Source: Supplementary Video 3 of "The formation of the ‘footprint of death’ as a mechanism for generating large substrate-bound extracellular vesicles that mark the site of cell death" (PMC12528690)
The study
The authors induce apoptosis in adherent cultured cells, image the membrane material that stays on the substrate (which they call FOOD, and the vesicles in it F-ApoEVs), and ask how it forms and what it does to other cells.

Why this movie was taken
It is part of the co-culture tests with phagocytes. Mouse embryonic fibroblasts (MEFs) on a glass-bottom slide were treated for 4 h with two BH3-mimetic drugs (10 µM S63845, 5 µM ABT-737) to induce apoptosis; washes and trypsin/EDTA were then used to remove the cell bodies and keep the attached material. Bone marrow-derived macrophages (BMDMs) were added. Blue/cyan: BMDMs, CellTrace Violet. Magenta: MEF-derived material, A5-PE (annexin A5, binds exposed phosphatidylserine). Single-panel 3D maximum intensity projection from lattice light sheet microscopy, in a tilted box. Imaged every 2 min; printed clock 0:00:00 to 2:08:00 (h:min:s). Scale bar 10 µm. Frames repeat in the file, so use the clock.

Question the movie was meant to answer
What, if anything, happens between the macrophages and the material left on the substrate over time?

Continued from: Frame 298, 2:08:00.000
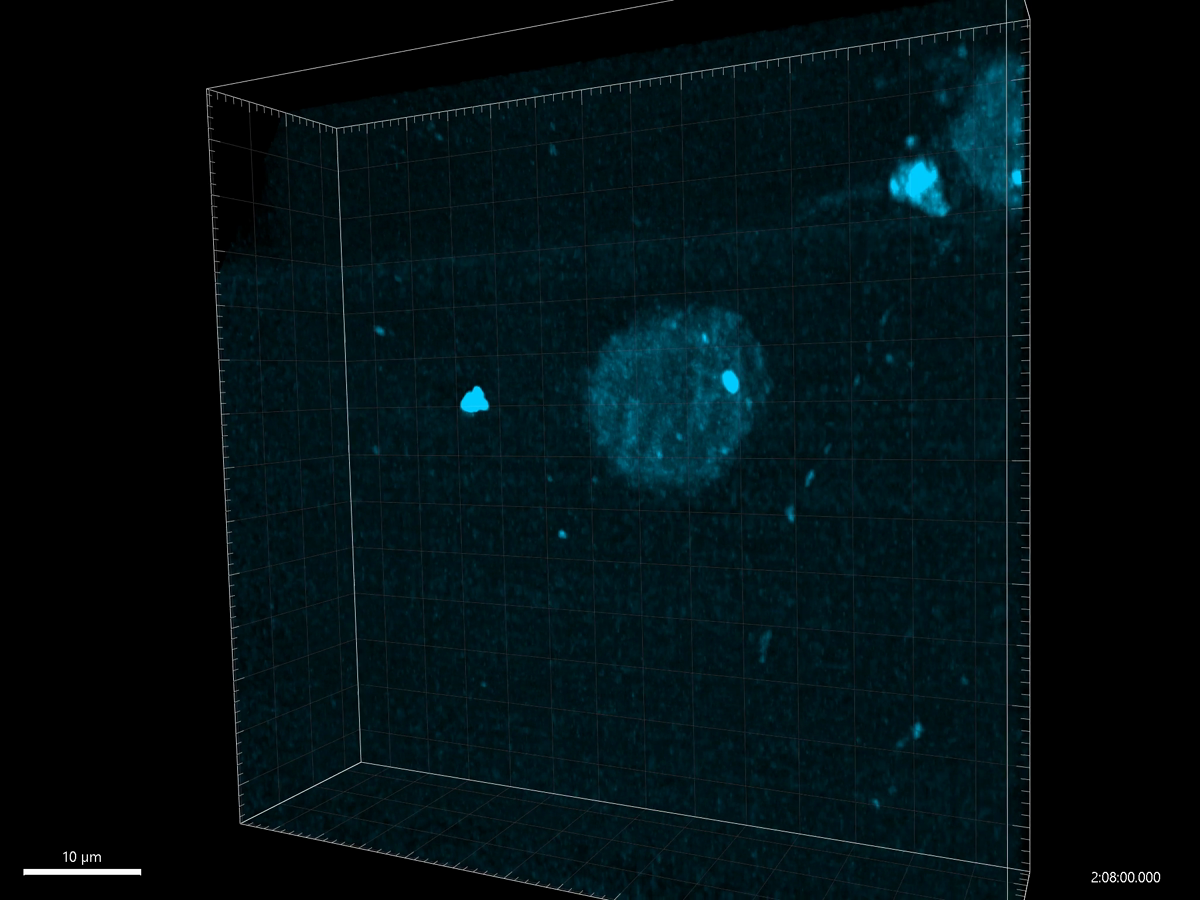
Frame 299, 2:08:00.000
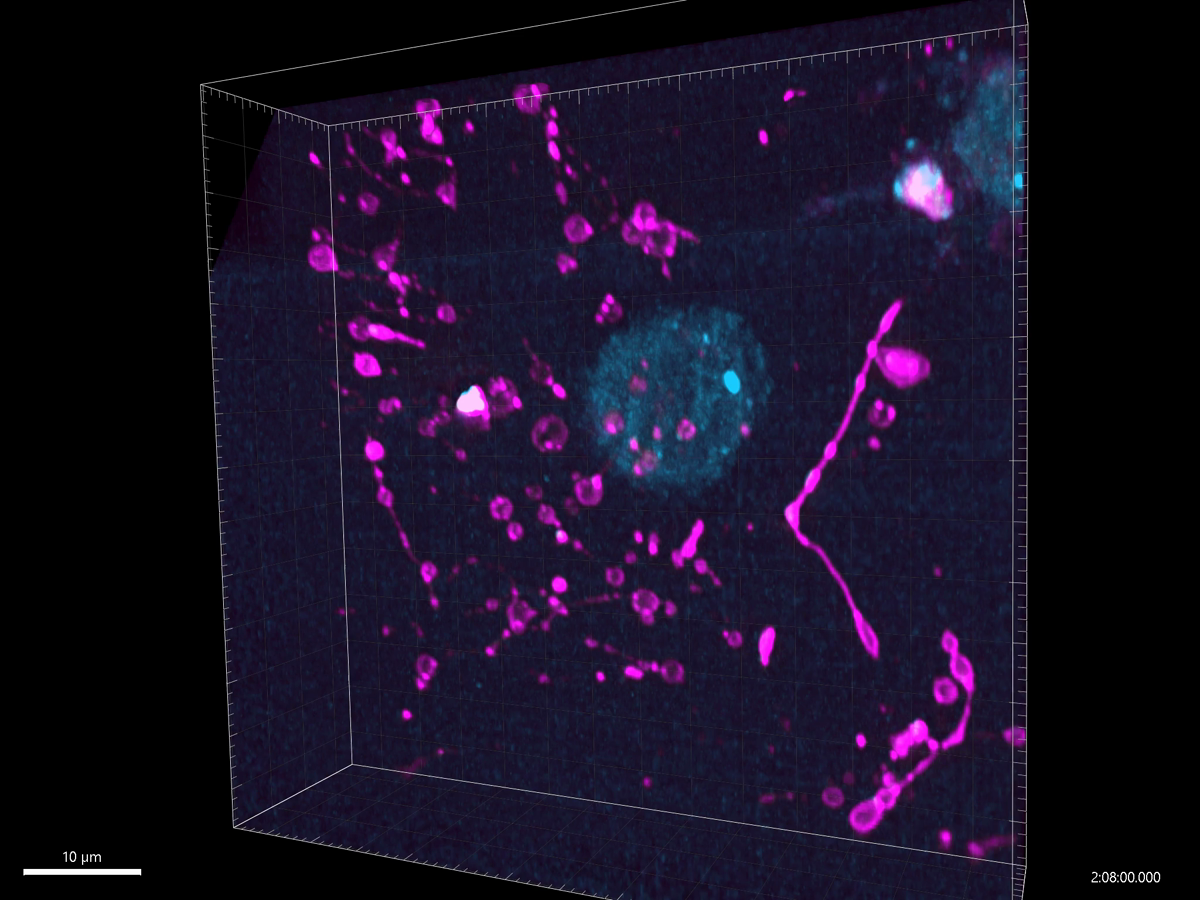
The system has not moved on: the clock is still 2:08, and A5-PE has been restored over the same CellTrace volume. The macrophage holds about four A5-positive rings and several smaller spots, mostly in its lower half, while abundant residue beside it stays uneaten.

With both markers together, the largest CellTrace punctum still stands apart from every ring, but two small CellTrace puncta lie at the edges of two rings. They could be endolysosomes docking on phagosomes, an early step in maturation, although chance overlap in projection would look the same. The rings remain hollow, so complete breakdown has not occurred.

I leaned too readily toward bleed-through for CellTrace on the residue: one small A5-positive spot below the cell carries clear CellTrace while a neighbour at least as bright in A5 lacks it. That spot may contain macrophage-derived material or dye debris.

Selective capture and probable engulfment remain the best reading, with digestion unproven.

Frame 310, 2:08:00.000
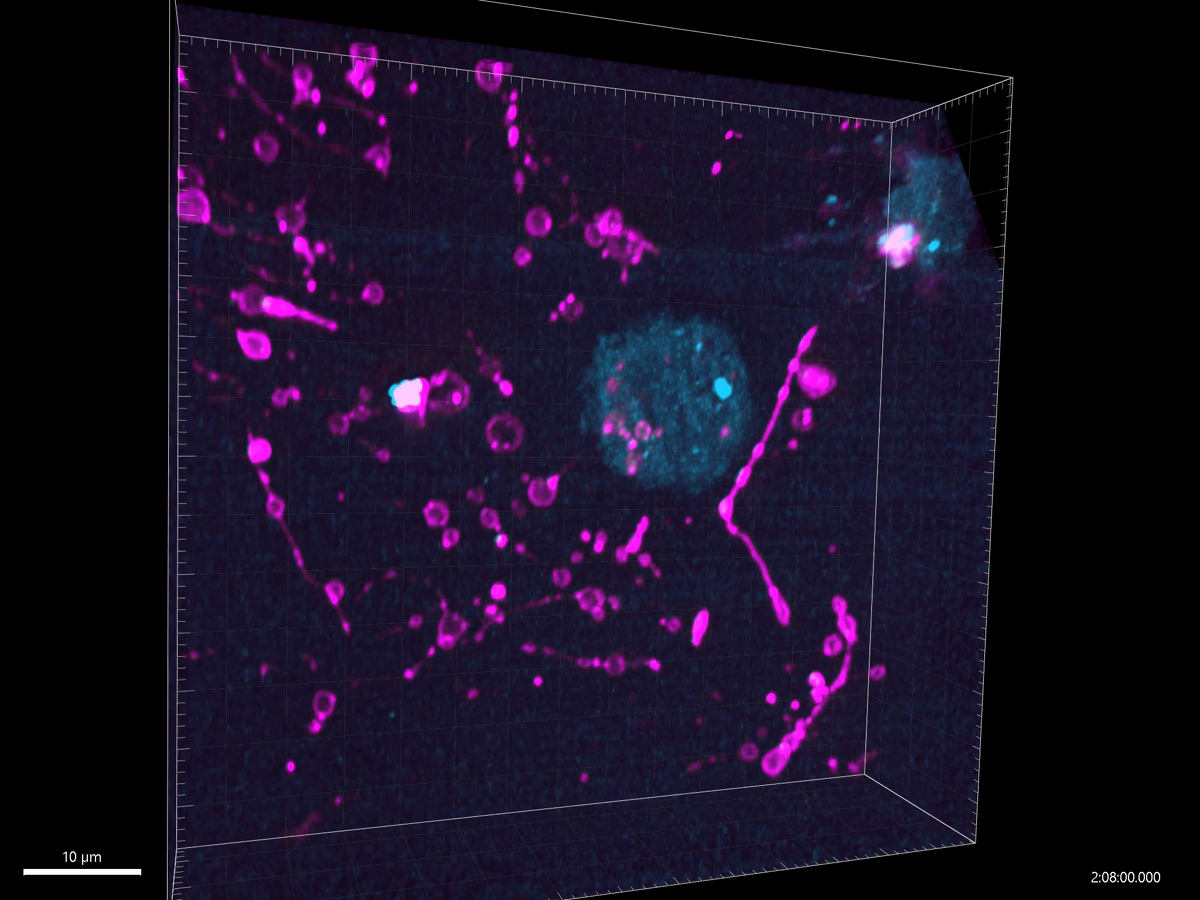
The macrophage now appears to hold its captured vesicles within its own thickness, which is the best evidence for engulfment so far. The clock stays at 2:08, so nothing has crawled or been eaten; the same volume is turned through a wide angle, which makes depth readable.

Residue beside the cell slides about 3–4 µm relative to the cell's outline, as expected for material several micrometres below the centre of a rounded cell. Most A5-positive rings shift much less and stay inside the outline from both sides, which places them near mid-height rather than in residue lying beneath it. One ring moves nearly 3 µm, so it probably lies close to the base and could still be at the underside. Their different depths fit separate phagosomes, although without a membrane marker a deep surface pocket remains possible.

The escaped strand's apparent approach to the cell is viewpoint only. Digestion remains unproven.

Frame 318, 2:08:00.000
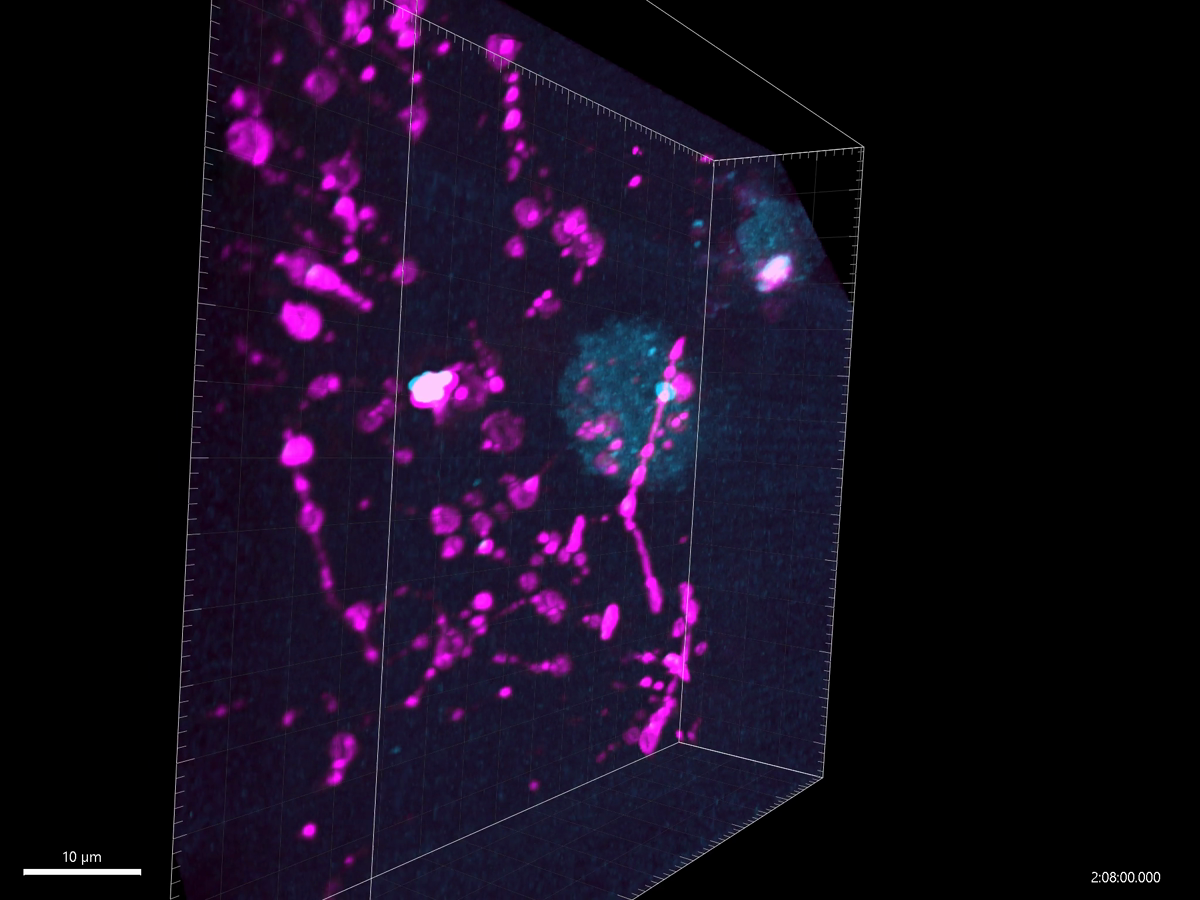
The macrophage is not re-engaging the escaped strand, and its large punctum is not fusing with it. Their overlap comes only from turning the same 2:08 volume further, because the strand and nearby residue slide together by about 3 µm relative to the cell once foreshortening is allowed for.

Most captured rings, and the largest CellTrace punctum, stay with the cell body instead. This strengthens the case that these F-ApoEVs are held above the substrate, probably in phagosomes, at roughly the height of the punctum. If the punctum is an endolysosome, its separation from the rings is therefore not simply a large height difference. Vesicles look more filled in from this oblique angle, probably through poorer depth resolution rather than breakdown.

The corner macrophage's dual-positive body now overlaps that cell and appears raised above the residue, whereas the other one tracks with the substrate. This makes carriage by the corner cell more plausible, though that cell is cut off by the volume edge. Digestion remains unproven.

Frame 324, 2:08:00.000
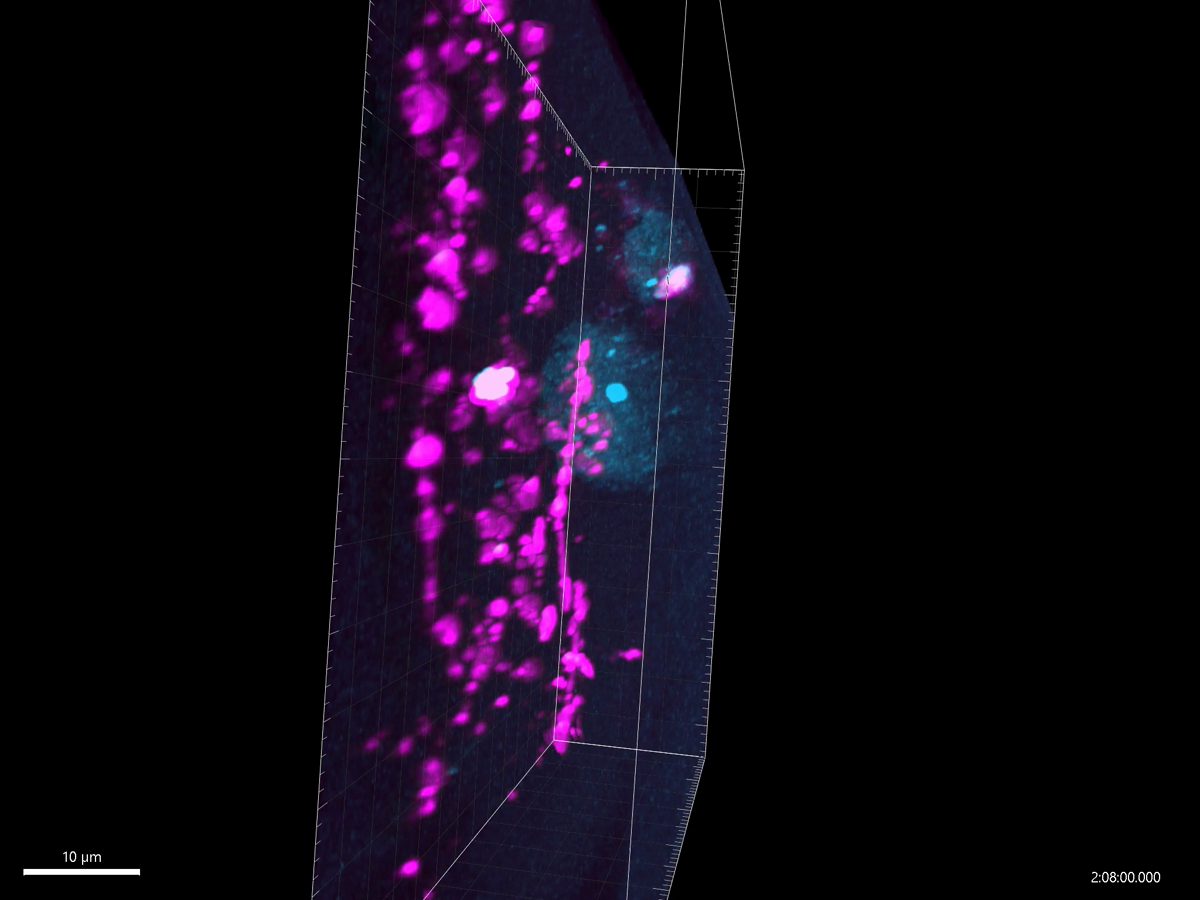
The macrophage carries its captured F-ApoEVs off the substrate, although this angle makes most of them look lower than they are. This is still the 2:08 volume, turned close to edge-on, so nothing has crawled or fused. The residue now collapses toward a thin sheet with the rounded cell body rising from it.

As the view turns, the punctum, probably an endolysosome, separates from the escaped strand and sits roughly 5–6 µm above it, whereas the captured vesicles seem to lie only about 2–3 µm above. The view is still some 10° short of edge-on and those vesicles lie farther from the strand than the punctum does, so their height is underestimated here. The apparent gap is therefore no evidence that phagosomes are confined to the cell's base. Pockets in the cell's underside remain possible for the lowest vesicles, so engulfment is likely rather than proven.

The corner macrophage's dual-positive body stays raised alongside that cell, supporting carriage. One A5-positive fragment near the lower strands also stands well clear of the sheet, so not all the residue is firmly attached.

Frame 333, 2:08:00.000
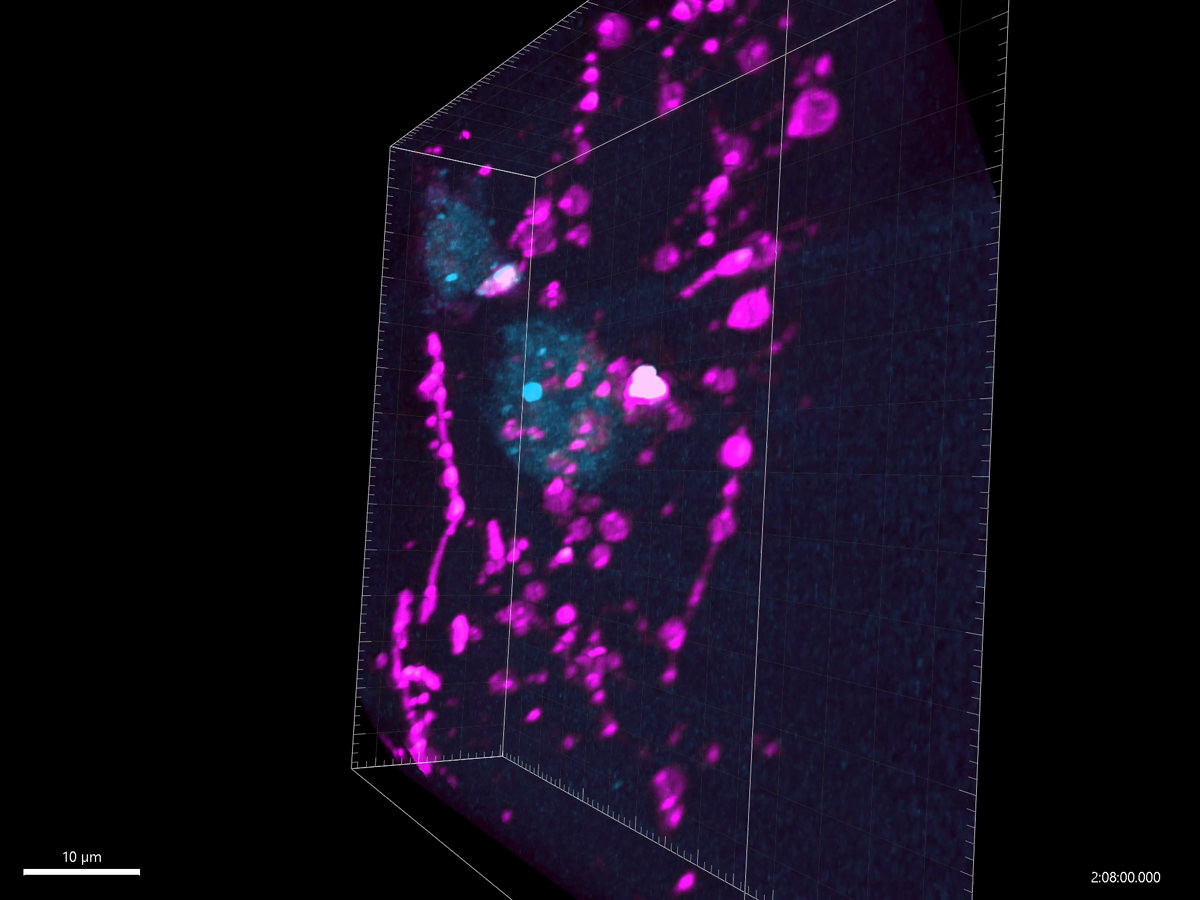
The macrophage is holding several of its captured F-ApoEVs clear of the substrate, which strengthens the case for engulfment. It is still the 2:08 scene, and as the volume turns through true edge-on to a view from beneath, nothing crawls or fuses. Edge-on, the residue collapses into one narrow line, while A5-positive vesicles stand at a range of heights above it. The highest, two rings and a bright spot, sit about 4–6 µm up, at mid-height in a cell body roughly 11 µm tall; a dimmer ring and its neighbouring spot sit nearer 2.5–3 µm. A deep surface pocket still cannot be ruled out, but shallow trapping beneath the cell does not explain the highest ones.

The largest CellTrace punctum, probably an endolysosome, lies at about the same level, 5 µm up. It stays well separated from those vesicles sideways, so there is no sign of fusion.

The corner macrophage's dual-positive body stays raised, about 9 µm up, and against that cell's flank, suggesting surface attachment more than ingestion. The other dual-positive body lies in the residue layer. The raised A5-positive fragment, also about 9 µm up with no cell visible around it, is probably loose debris.

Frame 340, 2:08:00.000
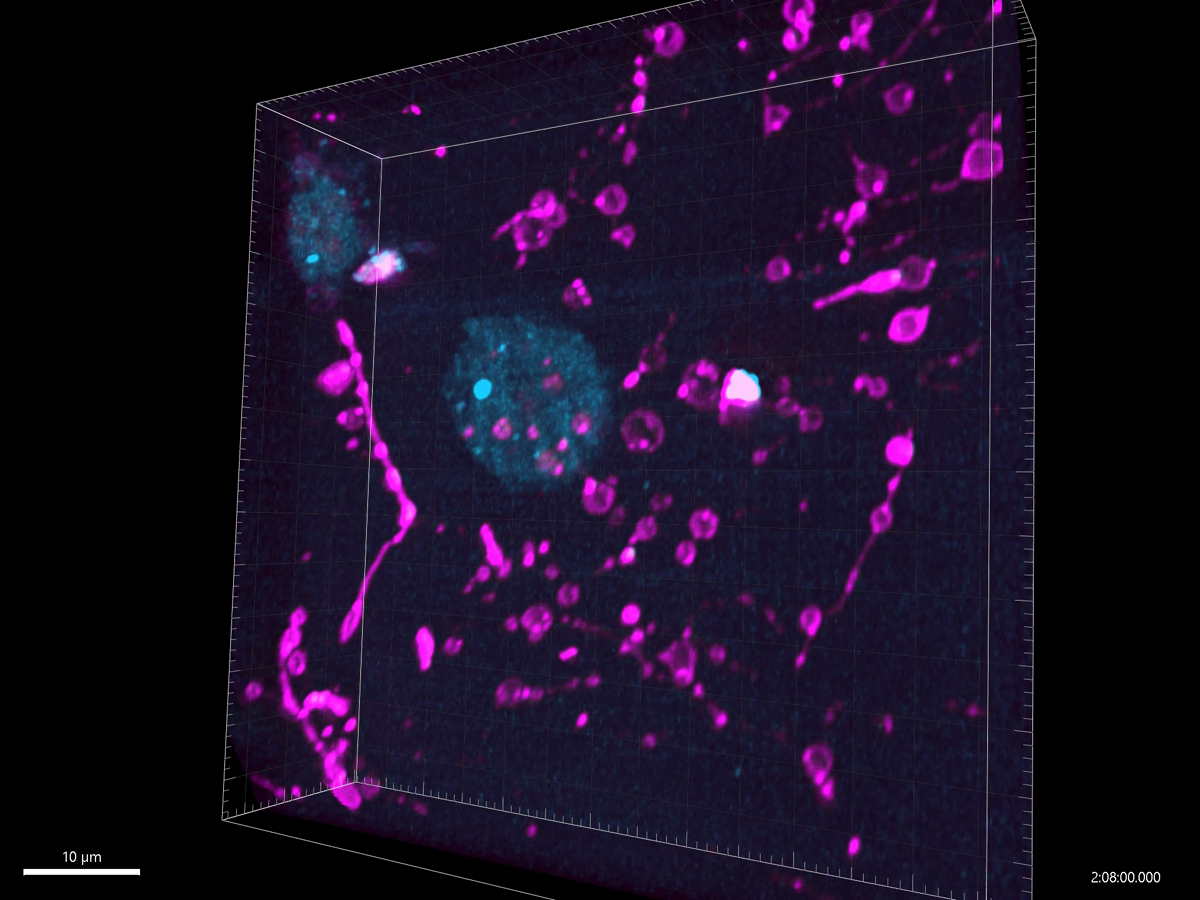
The macrophage still holds a small set of captured F-ApoEVs beside abundant uneaten residue. The clock stays at 2:08, so the changes come from turning the same volume back toward a face-on view.

As it turns, a hollow vesicle about 3.5 µm wide that had overlapped the cell slides clear of its flank, showing that it lies outside. About four rings and several smaller spots stay within the outline, supporting retention by the cell, probably in phagosomes. Vesicles look hollow again, so their filled appearance was a viewing effect and not breakdown.

The retained rings are mostly 1–2 µm wide, and some are dimmer than their larger neighbours outside. Smaller or more weakly anchored vesicles may be easier to pull free, but compaction, annexin loss or the dimming of signal through the cell could contribute.

The dual-positive body nearest this macrophage shows CellTrace offset from its A5-positive base, so it may be macrophage debris stuck to residue rather than one uniform fragment. Digestion remains unproven.

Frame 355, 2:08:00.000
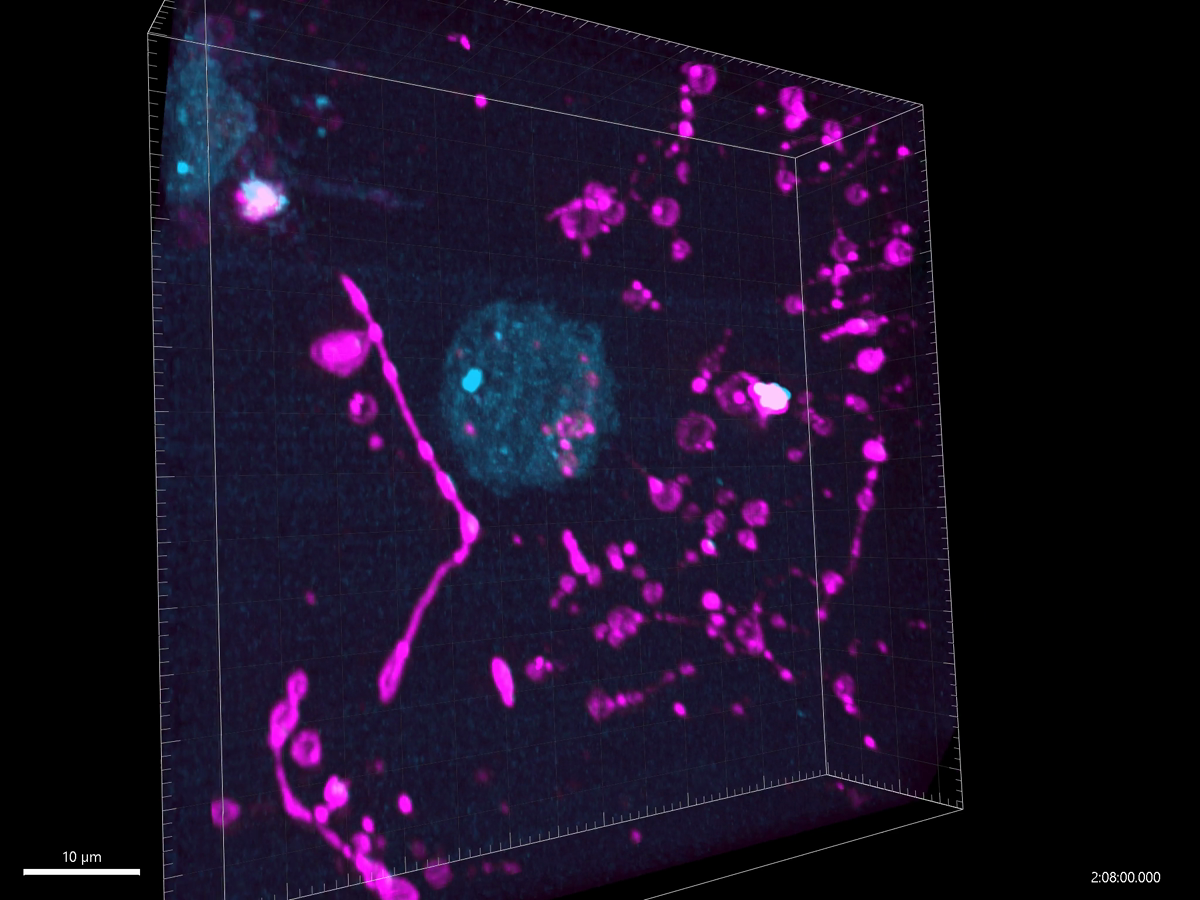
The macrophage holds its catch at different depths, so not all the vesicles within its outline are equally likely to be fully engulfed. The clock stays at 2:08 and the same volume swings through face-on to the opposite oblique view, so the rings' apparent gathering on one side is not phagosome clustering.

Relative to the cell body, one A5-positive ring slides about 5–6 µm, almost as far as residue beside the cell, so it sits within about 1 µm of the residue layer. It had nevertheless travelled with the macrophage in the final minutes before 2:08, so it is held by the cell, perhaps in a basal phagosome or an unclosed cup, and is not simply residue the cell happens to cover. Another ring and a small spot shift only about 1 µm, which places them near mid-height and makes them the stronger candidates for closed phagosomes. The large CellTrace punctum stays apart on the opposite side, still with no sign of fusion.

Face-on, a gap of roughly 1 µm separates the corner macrophage's visible body from its dual-positive neighbour, arguing against ingestion; contact through thin, dim processes remains possible.

